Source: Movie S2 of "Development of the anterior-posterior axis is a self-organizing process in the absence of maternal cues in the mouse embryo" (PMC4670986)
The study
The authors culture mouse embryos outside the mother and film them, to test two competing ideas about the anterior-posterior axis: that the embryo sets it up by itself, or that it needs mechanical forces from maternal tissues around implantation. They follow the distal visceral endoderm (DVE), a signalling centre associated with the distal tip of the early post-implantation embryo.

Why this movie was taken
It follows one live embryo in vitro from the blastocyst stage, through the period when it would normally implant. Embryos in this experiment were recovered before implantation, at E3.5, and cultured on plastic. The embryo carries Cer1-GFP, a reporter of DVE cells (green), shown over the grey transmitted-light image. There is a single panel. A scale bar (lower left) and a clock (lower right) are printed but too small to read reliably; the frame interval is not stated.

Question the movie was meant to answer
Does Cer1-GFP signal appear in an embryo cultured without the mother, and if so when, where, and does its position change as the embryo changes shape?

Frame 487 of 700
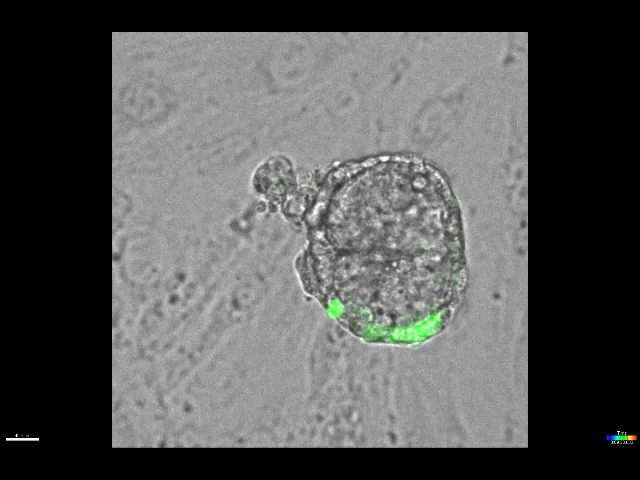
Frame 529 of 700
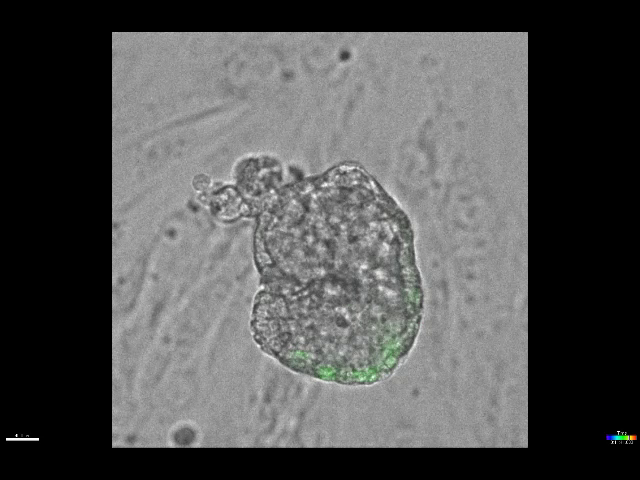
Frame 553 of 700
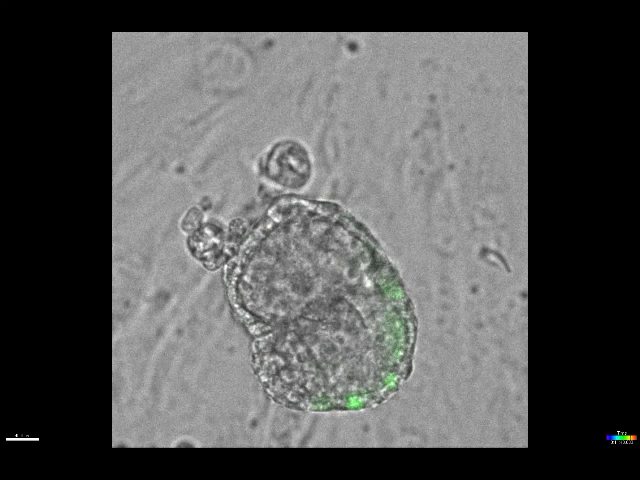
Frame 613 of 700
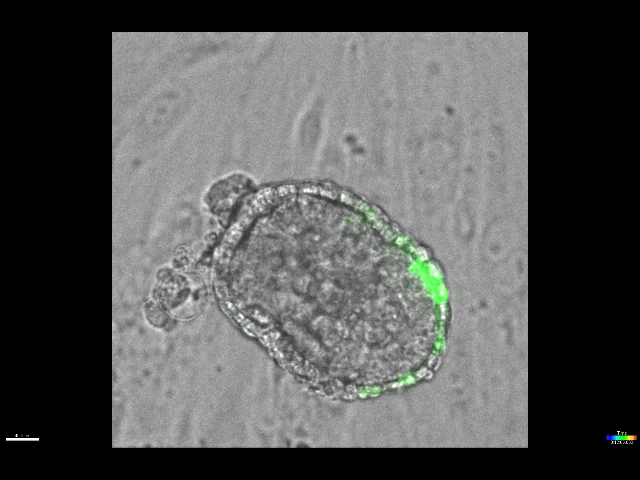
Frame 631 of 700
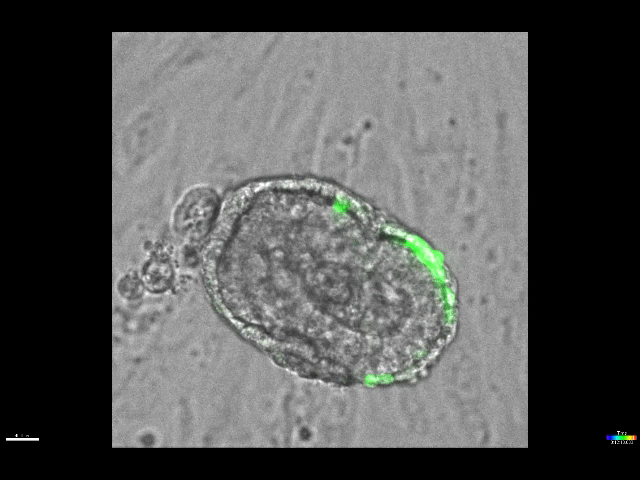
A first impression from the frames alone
The distal Cer1 cap becomes one-sided without a uterus. Seen: reporter caps the distal end at 487-518, becomes a soft flank band by 553, and is brightest as a compact flank block at 597-613, with only a few cells left at and beyond the tip. Known: DVE cells normally move proximally on one side and mark the future anterior. Inference: the embryo can probably break symmetry by itself. However, the change spans a recording break and a tilt, no cell is tracked, and local Cer1 activation or loss could give the same pattern.

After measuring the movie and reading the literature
Cultured mouse embryo's head-signal cells turn one-sided
In one mouse embryo grown in a dish, the glowing cells that first cap its far end later lie mostly along one side, which is the result the source paper itself reports and plots from this movie; whether those same cells moved there was not tested.

What could not be tested comes first. Tracking cells through the shift, marking tip cells, rebuilding the embryo in 3D and staining for posterior markers are all needed to call this migration of an anterior centre, and none can be done on this movie. A map of signal angle over time, the nearest available test, shows no continuous advance.

The change in position is real in this one embryo. Around its own axis, 9-10% of Cer1-GFP signal lies on the right flank at frame 475 and 56-61% at the tip. At 577-697 the right flank holds more than half in 21 of 21 distinct images at all three thresholds; within the claimed window, 577-631, it is 10 of 10, at 73-85%. Axis placement adds 3-6 percentage points of error in that window.

The route between these states is less clear than the first reader's sequence suggests. Before the recording break at 523/529 the domain already leans right, but axis error reaches 24 points. At 541-571 the brightest pixels are at or left of the tip in 6 of 6 images, with only a blurred flank glow. The glow sharpens into the flank block within one time point, 571 to 577. That is focus or tilt: the block was probably already there. The paper's 45:00 still, in the pose of about frame 535, shows a bright cap with flank signal.

I still favour one-sided movement of DVE cells, at about 70%, because tip signal is largely lost, because the paper shows migrating strings of Cer1 cells in another embryo, and because this is the known behaviour of the tissue. Tilt and reporter turnover remain live rivals.

The claim is the paper's own. Figure 1A is built from this embryo, and 58.3% of 66 embryos became asymmetric. Hanging drops gave 54.3% (n = 35). Movie S3 gives one partial repeat, one-sided but without a clear earlier cap; Movies S1 and S4 cannot test it. A later gel culture reports 12 of 18 asymmetric egg cylinders. This movie alone does not exclude mechanical contact, since the embryo grows on plastic.

One feature goes uncommented: a separate focus on the opposite flank in 6 of 6 final images (667-697), holding 19-39% of signal. It is visible in the 59:00 still, its cause is untested, and one embryo cannot decide it. As a discovery the finding scores low: it is sound as an observation, and already published.

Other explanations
1) Tilt or focus makes an already tilted domain look newly one-sided: about 15% as main cause of the apparent shift. For: jump in one time point with blur sharpening. Against: it does not explain loss of most tip signal, from 56-61% at 475 to 5-22% at 577-631, nor persistence through two later poses.
2) Reporter loss at the tip plus activation on the flank, without movement: about 12%, and likely a contributor. For: expression reporter, no tracking. Against: migrating strings in Fig. S1E.
3) Splice or display artefact alone: about 3%. Against: Fig. 1A shows the same one-sided domain. Signal sums come from a display merge and are not calibrated.

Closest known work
Nearest: PMC4670986 (opened in full), same embryo, same claim; nothing substantive is left as new. PMC8826647 (passages read): E4.5 embryos in 3D gel, Lefty1 DVE cells migrate, 12 of 18 egg cylinders asymmetric by a 3D index; differs in gel, stage and reporter. PMC6553843 (passages): Cerl-GFP cells migrate one way in 100% of controls recovered at E5.5 (n = 4). PMC11511681 (passages): AVE cells displaced laterally lose marker expression, relevant to the late pattern. PMC4216468 (passages): review; Lefty1/Cer1 domains are already tilted before migration. PMC10476174 (passages): uterus-like culture; nothing on Cer1 in the passages returned.

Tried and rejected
Automatic outline and ellipse axis: attached debris pulled the axis; replaced by hand-set axes. Image-coordinate centroid: embryo moves and tilts. Angle-time map as a test of movement: no continuous front, and the main step coincides with a focus or tilt change, so it does not support movement directly. Dim 541-571 band as a biological intermediate: rejected, blurred glow sharpens at 577, and Fig. 1A at 45:00 shows a bright cap plus flank in the pose of about frame 535. My earlier draft counted 14 late measured images; the correct number was 12, now extended to 21.

